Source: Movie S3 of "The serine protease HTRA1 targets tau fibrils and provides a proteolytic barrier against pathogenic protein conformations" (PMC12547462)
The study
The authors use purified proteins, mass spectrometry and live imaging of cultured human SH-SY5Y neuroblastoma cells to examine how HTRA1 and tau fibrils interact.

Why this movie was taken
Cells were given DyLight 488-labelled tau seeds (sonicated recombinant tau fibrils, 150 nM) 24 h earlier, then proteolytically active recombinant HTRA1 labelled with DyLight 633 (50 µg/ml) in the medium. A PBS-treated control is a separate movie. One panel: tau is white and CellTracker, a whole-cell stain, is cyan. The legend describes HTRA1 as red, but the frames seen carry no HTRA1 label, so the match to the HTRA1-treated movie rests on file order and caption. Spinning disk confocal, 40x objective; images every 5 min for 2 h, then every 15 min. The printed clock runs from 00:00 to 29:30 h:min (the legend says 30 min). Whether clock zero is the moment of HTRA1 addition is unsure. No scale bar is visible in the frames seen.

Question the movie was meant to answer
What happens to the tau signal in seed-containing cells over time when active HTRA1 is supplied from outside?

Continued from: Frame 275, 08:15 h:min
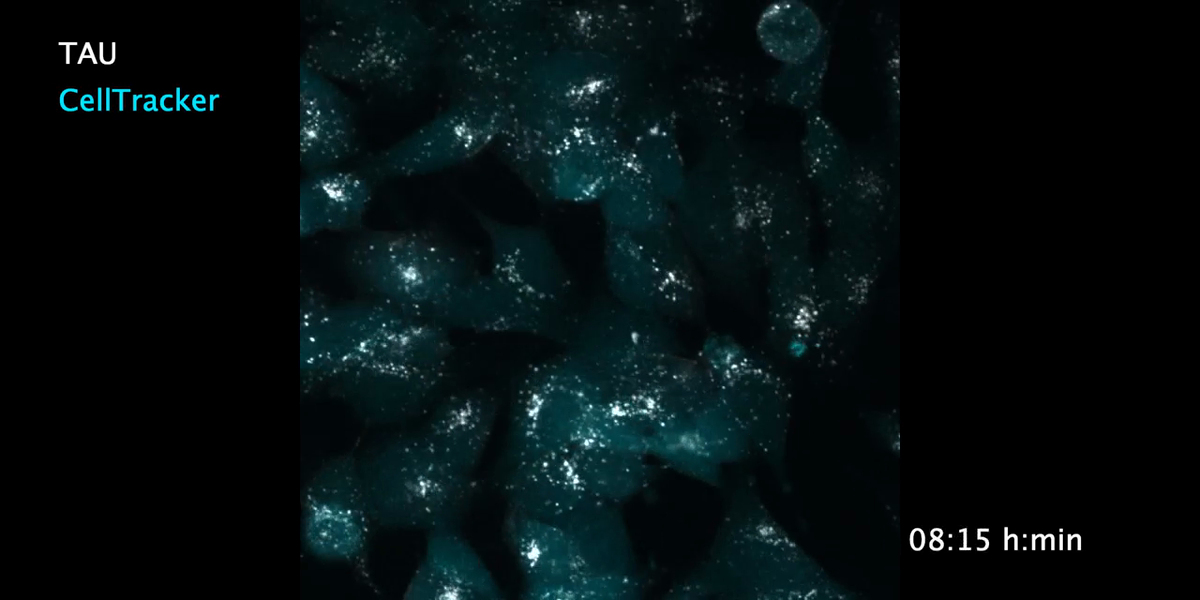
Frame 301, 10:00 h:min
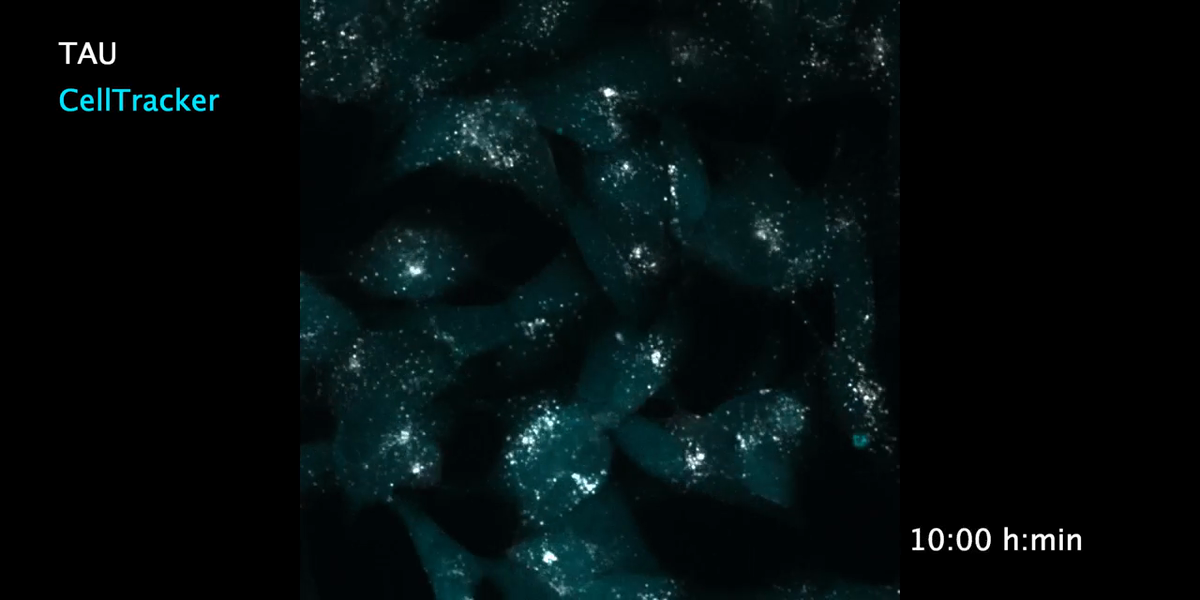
The cells are pulling the crowded groups apart into individuals, and tau falls steadily through this interval. The left-hand cell with the compact cluster is briefly joined by the edge cell, which rounds at 08:30, stretches against it by 08:45 and moves down to the group below by 09:00. By 09:45 it has also parted from its right-hand neighbour and sits as an isolated oval, its cluster still compact. A stable central cluster despite these shape changes fits vesicles held near the microtubule-organizing centre.

The heavily loaded middle group likewise resolves by 09:45 into separate cells, joined only at narrow contacts, probably through contraction and weakened adhesion. On the right, the end bearing the fragment reaches downward again with its puncta. The upper-right sphere loses its outline by 08:45, when a smaller rounded body lies beside a flatter one, as after division, but overlap with a bright neighbour prevents certainty. The lower-left ball is no longer seen by 09:45, fate unknown.

Total tau drops from about half to about 42% of its start. CellTracker also falls, to about 80%, as gaps widen and cells leave, so part of this step is fewer cells in view; even so, PBS-treated cells with a similar CellTracker fall keep about three quarters of their tau.

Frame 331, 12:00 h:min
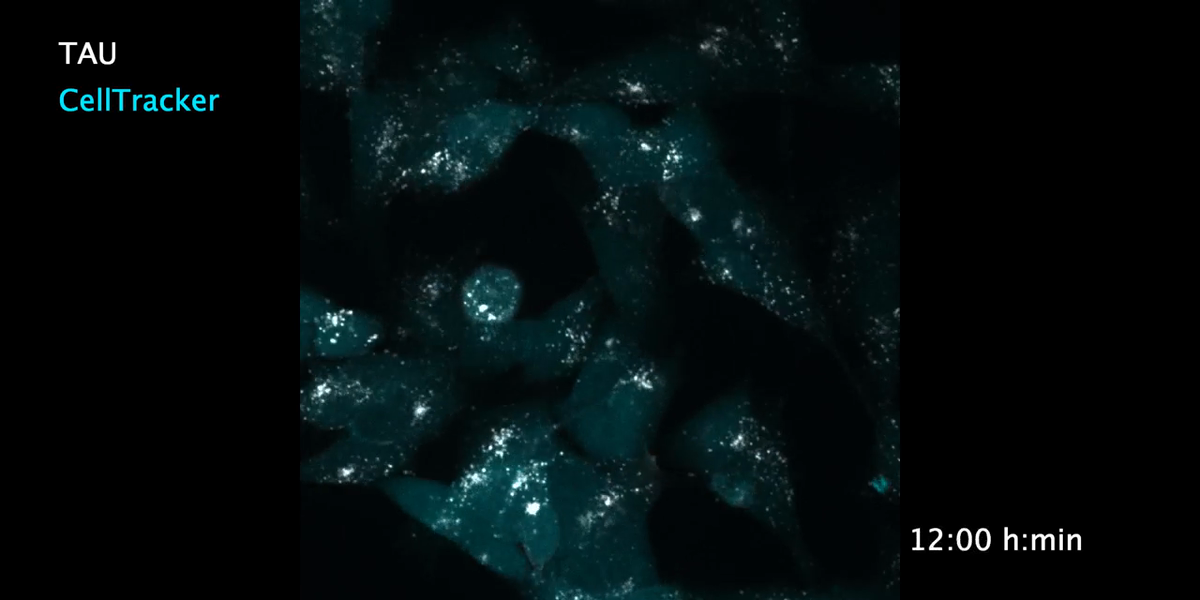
The isolated left-hand cell is rounding up, probably to enter mitosis, and its stored tau spreads out as it does so. It draws in to a compact, CellTracker-rich oval by 11:00 and is a smooth sphere against its lower neighbour by 11:15. Its tau first sits to one side as a tight cluster, then breaks into separate puncta across the sphere by 11:45. In other dividing cells, inward vesicle transport weakens and perinuclear organelles scatter, which would fit. No division is seen yet, so detachment or injury remains possible.

Elsewhere, cells regroup: the heavily loaded middle cell gains neighbours on both sides. In the upper right, a cell stretches into a long band and its central cluster loosens along it, probably by transport. Tau near the attached fragment fades as that end reaches the field's edge, so exit from view could explain it.

The fall in tau is slowing: the total goes from about 42% to 37% of its start, while PBS-treated cells stay near 75 to 78%. In the study's movie with inactive HTRA1, about half of the tau-positive area overlaps the enzyme by this time, so HTRA1 plausibly shares compartments with much of the tau here, though it is not imaged.

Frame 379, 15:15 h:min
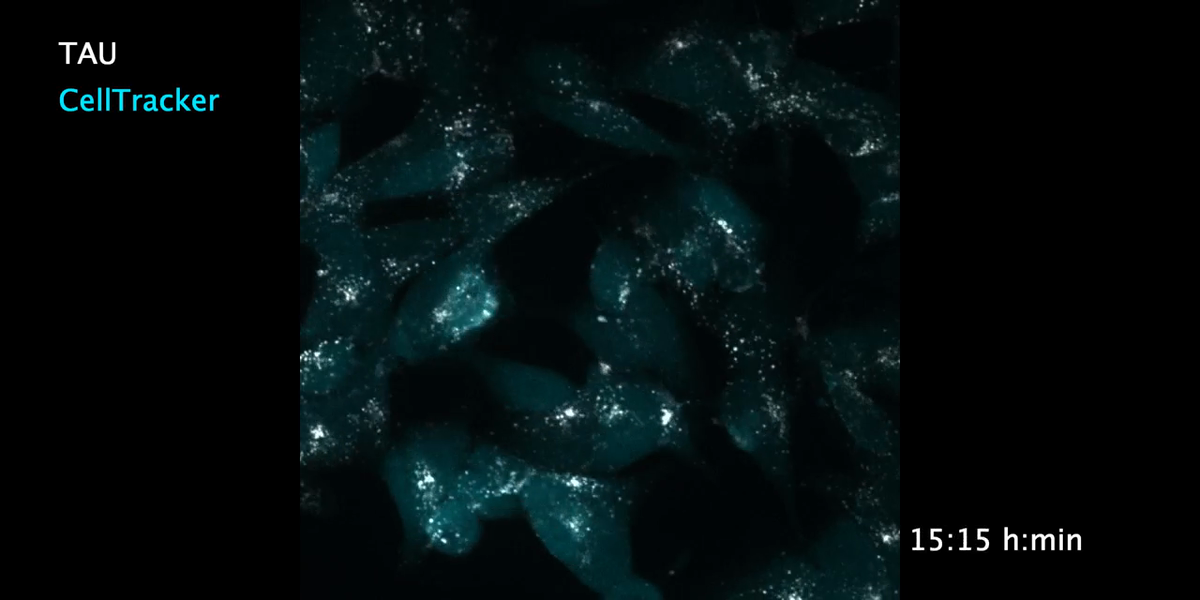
One cell in the upper right rounds up and probably divides, while the rounded left-hand cell condenses instead. The dividing cell is a sphere from 12:15 to 12:45 with puncta scattered through it, becomes two-lobed at 13:00 and flattens back along the cell band by 13:15 with puncta regathering. That timing suits mitosis, and each lobe holds tau, so division would share out the load.

The left-hand cell stays round for about an hour and a half, then shrinks abruptly between 12:45 and 13:00 into a smaller, intensely CellTracker-rich body, with dark pockets inside it by 13:15. Concentrated cytoplasm and vacuole-like pockets suggest a dying cell, perhaps after a failed mitosis. By 14:45 it lies against or over an elongated neighbour, and by 15:15 their outlines overlap. Its puncta stay bright throughout. Condensed bodies like this are also common in PBS-treated cells, so it does not point to HTRA1 toxicity.

The heavily loaded middle group spreads into a dome by 13:30, then parts by 14:45 into lobed cells around a cleft, their clusters redistributed but still bright. Total tau now holds at about 38% of its start, a plateau that suggests the remaining tau is harder to reach or to break down.

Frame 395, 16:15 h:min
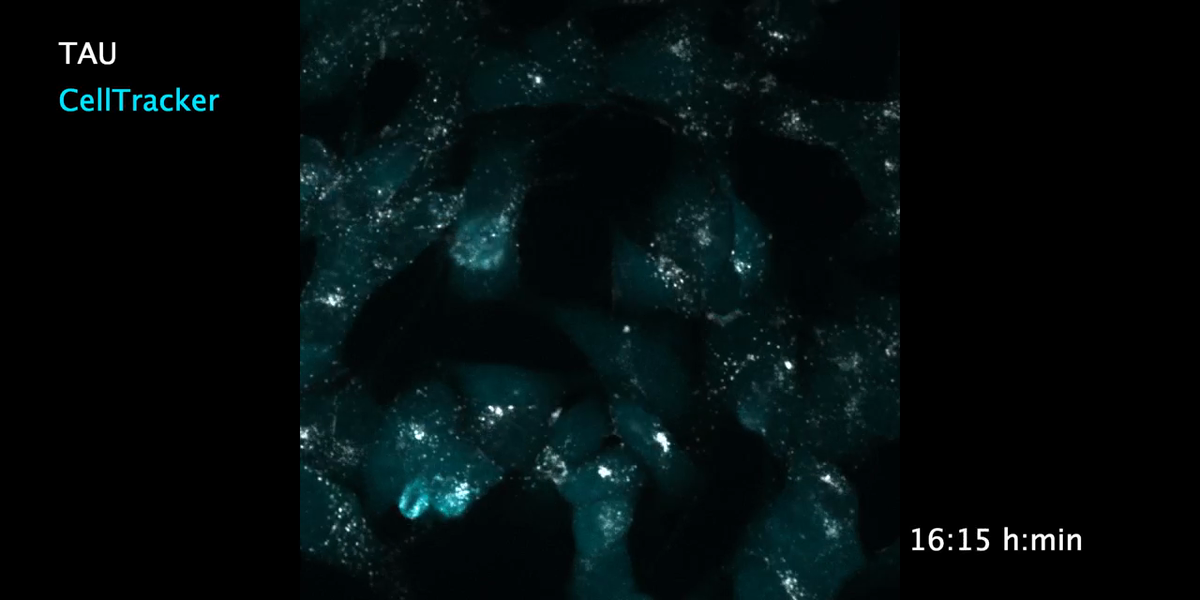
One cell in the lower-left group is condensing, probably dying. Its rounded lobe shrinks abruptly between 15:45 and 16:00 into a small CellTracker-rich ball with a dark central band, and by 16:15 it is grooved and brighter beside a second bright, tau-bearing body. Loss of volume concentrates cytoplasm, as in apoptosis. Mitosis remains possible, since chromosomes could form the dark band, but the small size argues against it. Similar condensed bodies appear in PBS-treated cells, so this does not implicate HTRA1.

The earlier condensed left-hand body stays compact and moves upward with the dimmer cell around it, so it may be engulfed by that neighbour or lying over it. Its bright tau puncta fade to a fine, hazy mottling. Breakdown in that body could explain this, but so could dispersal or focus.

Over the field, tau neither falls nor recovers: it stays near 38 to 40% of its start, as it has since about noon on the movie's clock, and compact bright clusters persist in several cells. Any clearance has slowed greatly, leaving a resistant remainder.

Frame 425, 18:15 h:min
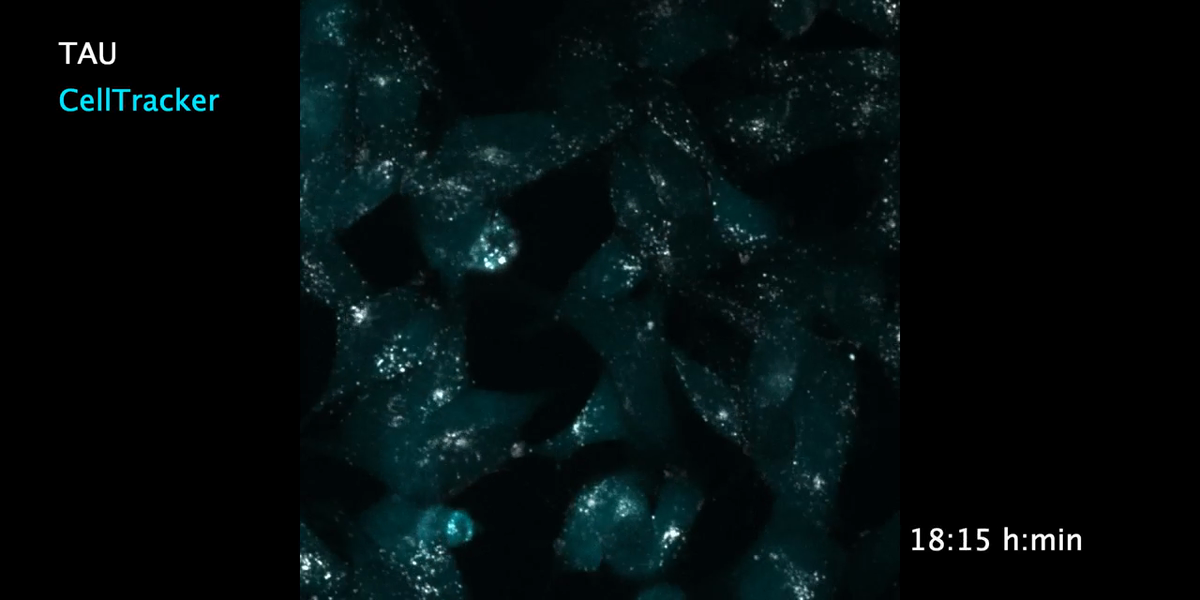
The condensed, CellTracker-rich left-hand body has not lost its tau. By 16:30 it is a distinct sphere with separate puncta again, and from 17:00 to 18:15 these become coarser and brighter, gathering toward its lower side. Dispersal or focus therefore explains its earlier haze better than breakdown. The coarsening could mean vesicle clustering or fusion in a compacted cell, while a flatter neighbour now spreads against it.

The paired bright bodies below draw apart by 17:00 and shrink rather than spreading as daughter cells would. The left one is hard to find by 17:30, leaving one small, ring-like ball with a tau spot. This favours apoptotic condensation and fragmentation over mitosis; removal by neighbours is possible but not seen.

In the lower middle group, a long cell shortens and rounds by 18:00, and tau spreads across its body. Several neighbouring clusters look looser and finer, but the total is flat at about 38% of its start, so tau is being rearranged here rather than lost. PBS-treated cells hold about 77%, and their puncta remain as bright as at the beginning.

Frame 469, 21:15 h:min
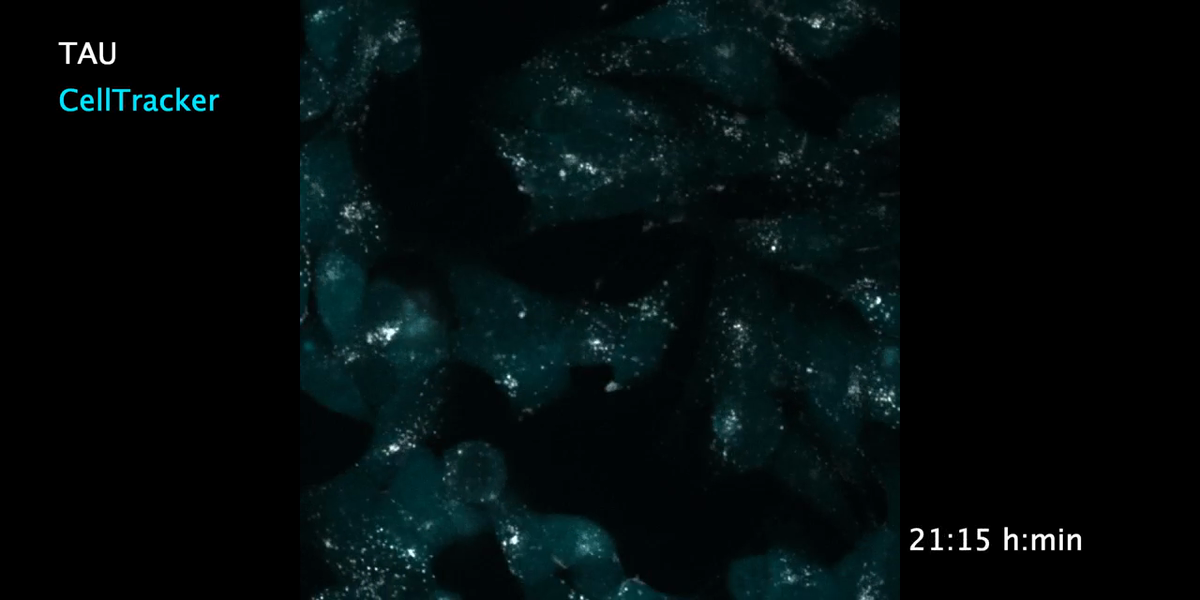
One cell at the lower left is rounding up, probably to enter mitosis, and its stored tau scatters as it does so. Its puncta gather into one tight central spot by 19:15 and hold there through 20:15. The spot is gone by 20:45, and from 21:00 what is probably the same cell is a sphere with fine puncta, many near its rim. Loss of the perinuclear organelle cluster would fit, though focus, detachment or stress could contribute, and no division is seen yet.

Neighbours reach across the gap below the condensed CellTracker-rich body and form a continuous bridge by 20:15. That body then blurs, and its coarse puncta become haze over a neighbour by 21:15; because its outline softens too, lying out of focus explains this better than proteolysis. The small apoptotic-looking ball is only a faint haze by 21:15, probably also out of focus.

The rounded lower-middle cell flattens by 19:15, so its rounding was temporary. After hours of plateau, total tau slips from about 37% to about 32% of its start around 20:30. CellTracker dips at the same time, so shifts in focus or in the cells present may account for much of this second step.

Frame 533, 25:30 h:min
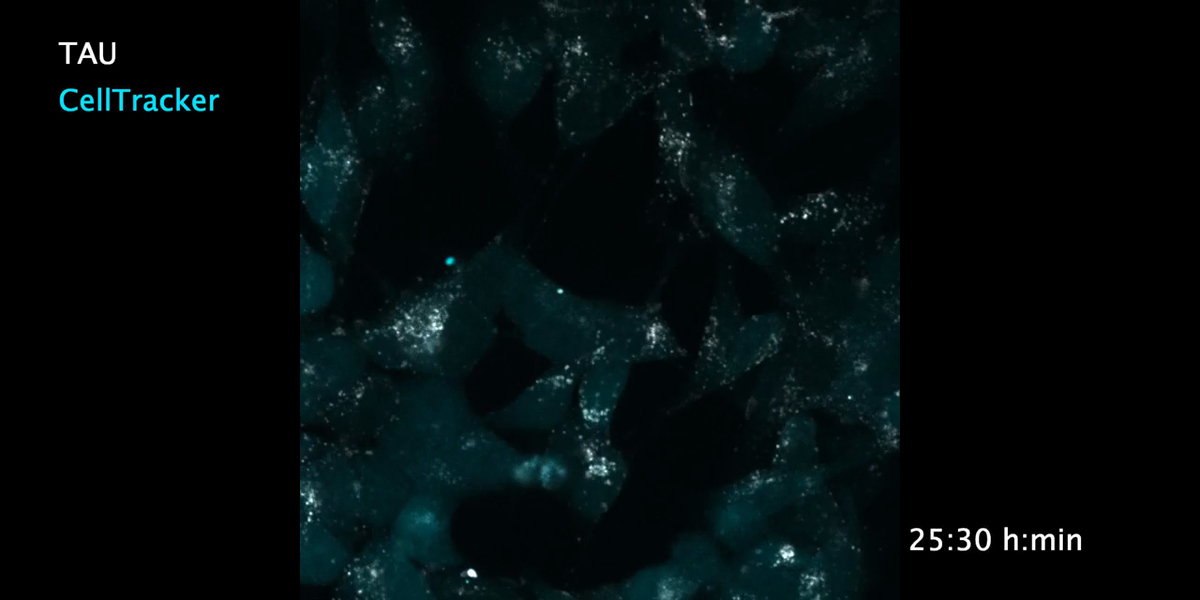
The rim-speckled sphere has probably divided, and the surrounding cells open gaps around the bridge and build new links. By 21:45, two small rounded cells flank the place where the sphere sat, each with a tight tau cluster, as if scattered vesicles had regathered around each daughter's microtubule-organizing centre. Both flatten into their neighbours by 22:30. The split itself is not resolved, so two unrelated cells remain possible.

Below the bridge, a tau-ringed lobe separates as a small rounded cell by 23:15, then elongates into a spindle with puncta along one side. From above, a cell sends a thin process toward the bridge from 22:30; it thickens into contact by 24:00, then is barely traceable by 25:30. At the tip of a lower cell, a CellTracker-rich body becomes lobed with dark pockets by 24:00, and its lobes stay clustered at 25:30. It carries little distinct tau and is probably apoptotic debris, perhaps engulfed.

The left-hand cell's compact cluster opens into many fine puncta that remain bright, favouring dispersal there. Across the field, tau settles near 30% of its start, while PBS-treated cells keep about three quarters, so these cells now hold far less tau than untreated ones.

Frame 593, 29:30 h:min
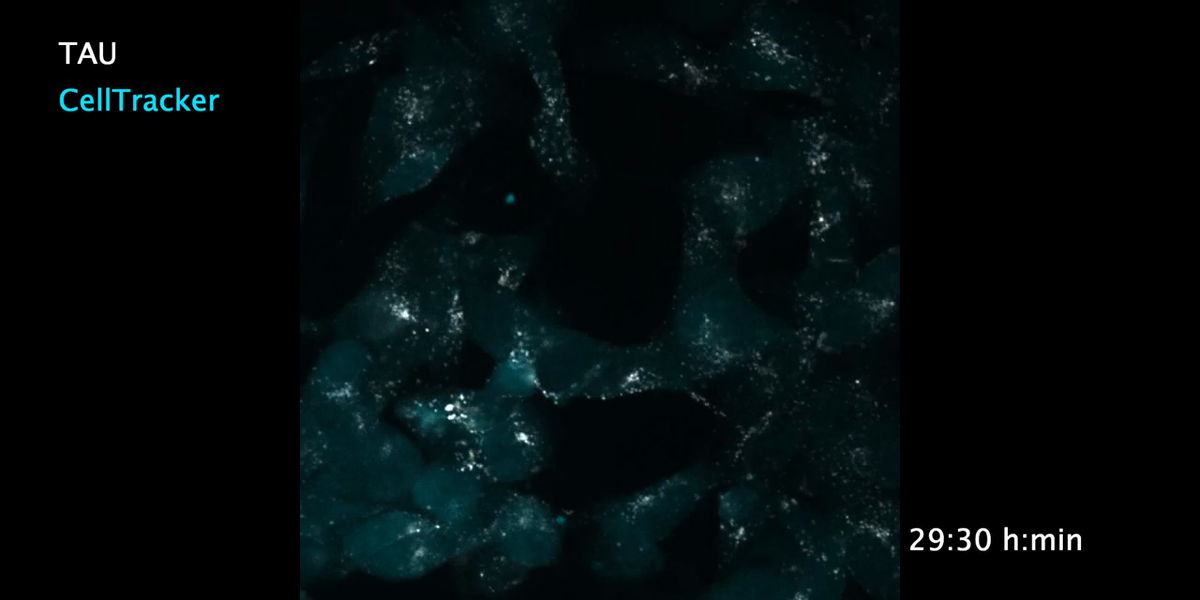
The cells end the movie with about 30% of their starting tau signal, still moving what remains. In the heavily loaded left-hand cell, the dense cluster loosens by 26:45 and is a smaller bright clump among scattered puncta by 29:30. HTRA1 or lysosomal proteolysis could contribute, but a mottled round body and neighbours shift around it, so dispersal, overlap or focus could too.

Below the bridge, the two small cells come together by 26:45, then one compact CellTracker-rich body remains against the bridge by 28:00, keeping its tau. Contraction probably explains this; death or overlap is possible. The bridge meanwhile reaches the right-hand cells, with puncta along its lower edge. The lobed debris stays clustered through 28:45, then lies beside coarse, bright tau, perhaps in a neighbour engulfing it.

Fine, dim puncta are now about as numerous as at the start, but bright ones have fallen to roughly a fifth. In PBS-treated cells, bright puncta are undiminished and total tau is about 73%, although CellTracker there has faded more (to 61%, against 72% here). Bleaching or dye dilution shared by both cultures therefore cannot explain the extra loss; HTRA1 treatment is the likely cause, though proteolysis itself is not seen.

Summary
These SH-SY5Y cells store internalised tau seeds as puncta, probably in endosomes and lysosomes, and keep repositioning them as they move. From 00:00 onward the total tau signal falls: to about 82% of its start by 01:00, 70% by 03:00, 57% by 07:00, about half by 08:15 and 38% by 11:30. It then holds until about 20:00 and ends near 30%. Over the same time cells break and remake contacts, and their tau gathers into compact groups or scatters again, as expected of microtubule transport.

Some cells also divide. One in the right-hand group rounds up with a dark central bar at 01:45, pinches at 02:00 and is two cells by 02:15; others at about 05:00, 13:00 and 21:45 probably do the same. The left-hand cell that rounds at 11:15 and a lower-left cell at 16:00 shrink into dense bodies and are probably dying, but such bodies are also seen in PBS-treated cells.

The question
Tau falls far more with HTRA1 than with PBS. Total tau ends at about 30% of its start, against about 73% in the PBS control, and tau per area of cell at about 27%, against about 81%. CellTracker fades less here (to 72%) than with PBS (61%), so bleaching, dilution or loss of cells common to both cultures cannot explain the extra loss. It is mainly bright puncta that go, to roughly a fifth of their starting number, while dim ones stay as numerous and bright puncta in PBS do not decline. Clearance is partial: isolated bright clusters remain at 29:30.

The movie supports HTRA1 treatment lowering stored tau, but one field per condition is compared, cells enter and leave, and HTRA1 is not shown, so where it acts and whether it cuts the fibrils is not seen. In the study's movie with inactive HTRA1, enzyme becomes detectable with tau only at about 4 h, so some of the earlier fall may have another cause. Tau signal declines in that movie too; it has a different display, so disaggregation without proteolysis, help to lysosomal enzymes or bleaching stay open.

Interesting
First, the loss slows to a plateau from about 11:30 to 20:00 with more than a third of the signal left. A fraction may be resistant, out of HTRA1's reach, or outlast the enzyme. The plateau is clear; its cause is a guess. Adding fresh HTRA1 at 12 h, comparing active with inactive enzyme on the same display, and a lysosome marker would separate these.

Second, tau puncta scatter through rounded cells and, at 02:00, lie in both halves of a dividing one. Division could share out seeds and lower the load per cell, although it cannot lower the whole-field total. A histone reporter with lineage tracking, or blocking division, would test how much it matters.

Third, lobed, CellTracker-rich debris lies beside unusually coarse, bright tau at 29:30. Engulfment of dying cells might pass concentrated tau to survivors; this is tentative, since overlap could look the same. Annexin V, a caspase reporter, a lysosome marker and z-stacks would test it.

